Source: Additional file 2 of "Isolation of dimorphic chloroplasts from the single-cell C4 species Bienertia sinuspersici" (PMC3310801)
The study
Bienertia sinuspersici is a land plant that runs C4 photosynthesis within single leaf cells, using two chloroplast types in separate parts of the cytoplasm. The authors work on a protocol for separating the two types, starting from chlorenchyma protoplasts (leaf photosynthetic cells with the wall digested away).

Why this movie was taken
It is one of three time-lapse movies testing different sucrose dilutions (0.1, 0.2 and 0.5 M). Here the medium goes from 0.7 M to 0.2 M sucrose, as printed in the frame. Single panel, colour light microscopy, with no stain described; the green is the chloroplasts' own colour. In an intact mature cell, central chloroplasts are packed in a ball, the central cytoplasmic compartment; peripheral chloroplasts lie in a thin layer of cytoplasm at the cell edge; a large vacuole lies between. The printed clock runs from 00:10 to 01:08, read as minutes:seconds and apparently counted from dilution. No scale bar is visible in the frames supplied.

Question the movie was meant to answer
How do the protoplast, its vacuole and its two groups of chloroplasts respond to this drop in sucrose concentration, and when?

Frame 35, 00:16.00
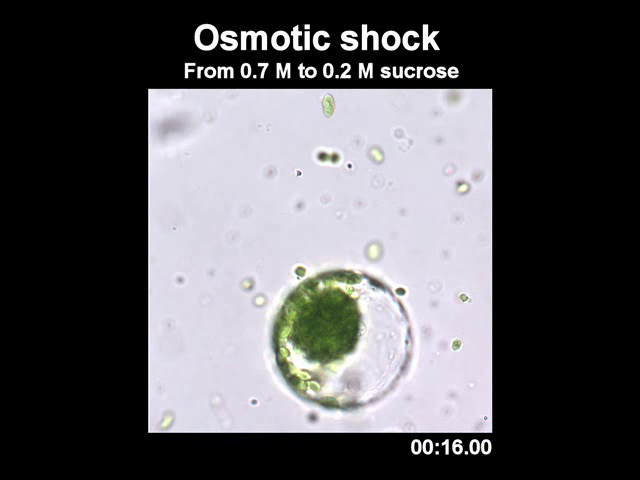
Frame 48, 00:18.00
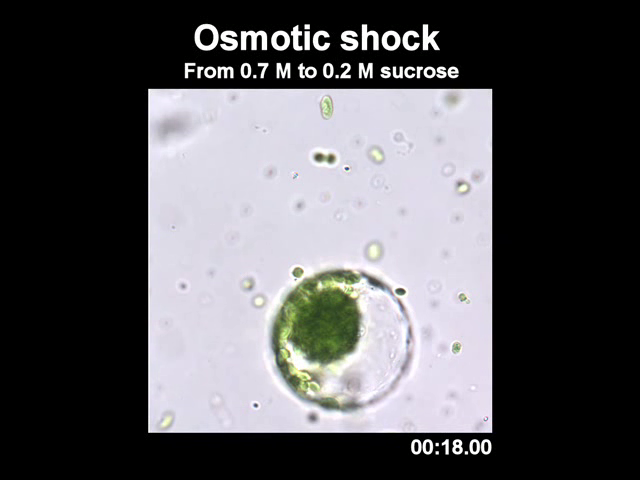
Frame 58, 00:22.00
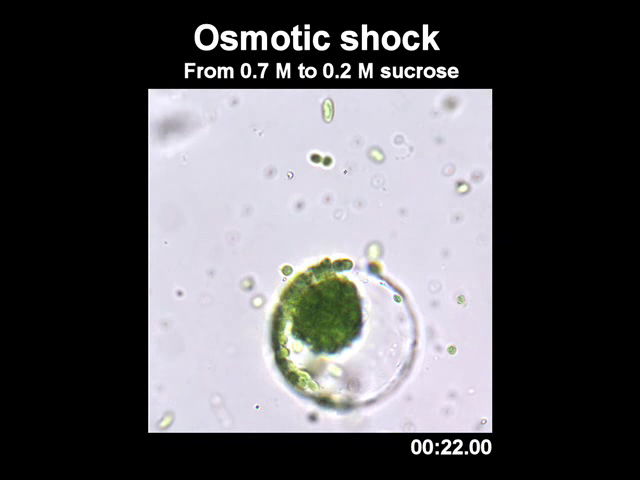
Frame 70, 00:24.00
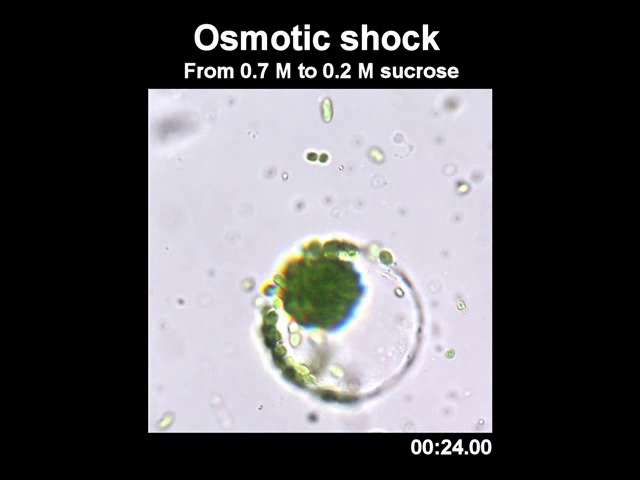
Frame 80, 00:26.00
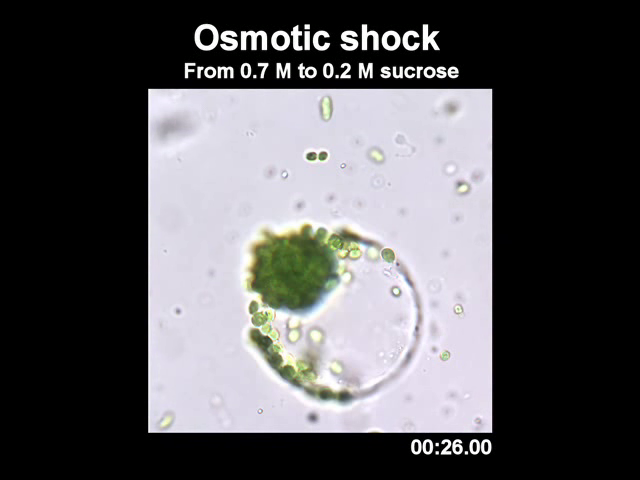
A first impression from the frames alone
Outline expands several times faster once the plasma membrane opens. My notes put the pre-rupture gain at about 3% in diameter over 10 s and the next gain at about 10% in 2 s. If real swelling, the intact plasma membrane and its cortex were limiting water entry or expansion. The tonoplast is known to be much more water-permeable than the plasma membrane in several plant cells, so exposing it could release fast vacuolar swelling and provide the push that ejects the ball. The permeability switch is inference. Springing open of the torn cortex, loss of roundness or flattening could give the same width gain.

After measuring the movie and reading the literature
Cell outline widens faster after the membrane tears
In both of the two filmed wall-less leaf cells that burst in dilute sugar solution, the outline widened slowly until the outer membrane visibly tore and then many times faster, possibly because that membrane had been holding back water from the vacuole, though the cause was not tested.

The cause is untested. The movies contain no vacuole volume, no tear in iso-osmotic medium and no aquaporin block, so what follows separates what is seen from what is inferred.

A wall-less plant cell takes up water through two membranes in series: the plasma membrane, then the tonoplast around the vacuole. Does swelling change pace when the outer one fails?

Seen, in 2 of 2 lysed cells: yes. At 0.2 M, with one image per 2 s, the radius rises steadily from 65.9 to 68.2 px over 10-20 s, 0.23 px/s. At 22 s the rim is broken at the top but the radius is only 69.6 px. It then reaches 75.8 px at 24 s and 85.6 px at 30 s, 1.8 px/s. The reader's numbers hold, but the fast phase is an uneven ten-second ramp. At 0.1 M the rate is about 0.3 px/s before a visible break at 12.0 s and about 10 px/s after. The 0.5 M cell, which does not lyse, shows no fast widening. A fixed speck and agreeing colour planes argue against a focus or colour artefact until 32 s; sizes after 42 s are not trusted.

Inferred, about 55%: the plasma membrane was limiting water entry, and the tear exposed a more permeable tonoplast. Rough permeabilities are 9 um/s before and some 70-330 um/s after; beet tonoplast is 4-270 um/s.

Against it: the 0.1 M cell widens five times faster than the 0.2 M cell for a gradient only 1.2 times larger; the post-tear model fits poorly; the apparent final volume is near the osmotic ceiling, so some flattening is plausible; and one rejected edge fit turns upward before the tear, as expected if falling outside sucrose or warming sped up inflow and caused the tear. The dark-rim fit shows no such upturn, and the change follows the tear in both cells, but this rival (20%) stands. Springing open is unlikely because the full width grows. That swelling drives the ball out fits Fig 1 but was not tested.

The source paper says vesicles 'continued to swell for a few seconds' after lysis, without a rate, acceleration or permeability argument; Fig 3 shows the change without comment. The principle that a cell's membranes differ in water permeability is known. What is left as new is the change of pace at the tear in two Bienertia cells. A vacuole dye in 3D and a laser tear in 0.7 M sucrose would decide it.

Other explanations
1. Outside sucrose still falling, or the ice-chilled cell warming, and the faster inflow itself made the tear (about 20%). For: the bulk protocol dilutes ice-cold cells with room-temperature EDTA buffer; whether this held for the movies, and conditions at the cell, are not stated; the a check free-arc fit has an upturn before the tear; the 0.1 M/0.2 M rate mismatch. Against: dark-rim widening is linear before the tear; acceleration follows the visible tear in 2 of 2 lysed cells at different times (about 21 and 12 s); one tracked particle shows no surge at 20-30 s.

2. Flattening or shape change at constant volume (about 15% as main cause). For: height is unseen; apparent final volume is near the osmotic ceiling. Against: the ball leaves the outline, which alone should shrink it; going from 68 to 86 px at constant volume needs the height to fall to about 63%.

3. Torn cortex springing open (about 5%). For: the rim is visibly open, and the 22-24 s interval is the fastest. Against: the full left-to-right width grows as well, and growth continues to about 40 s.

4. Focus, halo or colour-fringe artefact (under 5% for 20-32 s). Against: the fixed speck is unchanged and the colour planes agree. After 42 s a focus effect is likely.

5. Loss at the tear of some other barrier (cytoplasm layer, unstirred fluid) rather than the plasma membrane itself: not separable from the leading explanation.

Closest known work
Nearest opened: PMC3310801 (source), the same cells, says vesicles go on swelling after lysis. What is left as new is the measured change of pace at the tear, in 2 of 2 lysed cells.

PMC5024706 (opened): isolated beet vacuoles in hypo-osmotic medium, tonoplast Pf 0.4-27 x 10^-3 cm/s depending on pH. Same kind of vacuole swelling; differs in that the vacuoles are already isolated, with no before-and-after in one cell.

PMC5831814 (opened): review stating that membranes within one cell differ remarkably in water permeability, citing Maurel 1997 ('Purified vesicles of tobacco cell vacuolar and plasma membranes exhibit dramatically different water permeability and water channel activity'), which I did not open. It supplies the principle, not a test.

PMC2830944 (opened): vacuoles released from grape protoplasts by osmotic lysis, no kinetics in the passages read.

PMC1190192 (opened): tonoplast strands and folds as a possible membrane reserve, not water-entry rate.

Morillon and Lassalles 1999 and Murai-Hatano and Kuwagata 2007 are cited in PMC5024706; not opened.

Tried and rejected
- First outer-edge fit: same overall trend, but the free-arc radius turns up before the tear (72.0 px at 20 s) where neighbouring chloroplasts touch the edge. Replaced by the dark-rim fit; the upturn is reported as evidence against.
- Left-arc fits failed after lysis because of chloroplasts; replaced by the width check, itself contaminated at 20 and 22 s.
- 0.1 M fits after frame 94 jumped to wrong radii (about 108-144 px) and are discarded; later shrinkage there is judged by eye only.
- First 0.5 M fit started from a wrong circle; redone. The vesicle fit at frame 94 (88 px, residual 3) is discarded; afterwards the vesicle grows slowly, about 58 to 62 px. Its membrane is unknown, so it is not used as a test of the tonoplast.
- Whole-field registration was dominated by moving debris, with one outlier of 110 px, and is not used. The particle track is one particle and jumps to another object at 32 s.
- The constant-permeability model cannot separate permeability from a change in outside concentration; its values are rough scale only.
- Literature searches did not return an openly licensed two-membrane comparison in protoplasts.

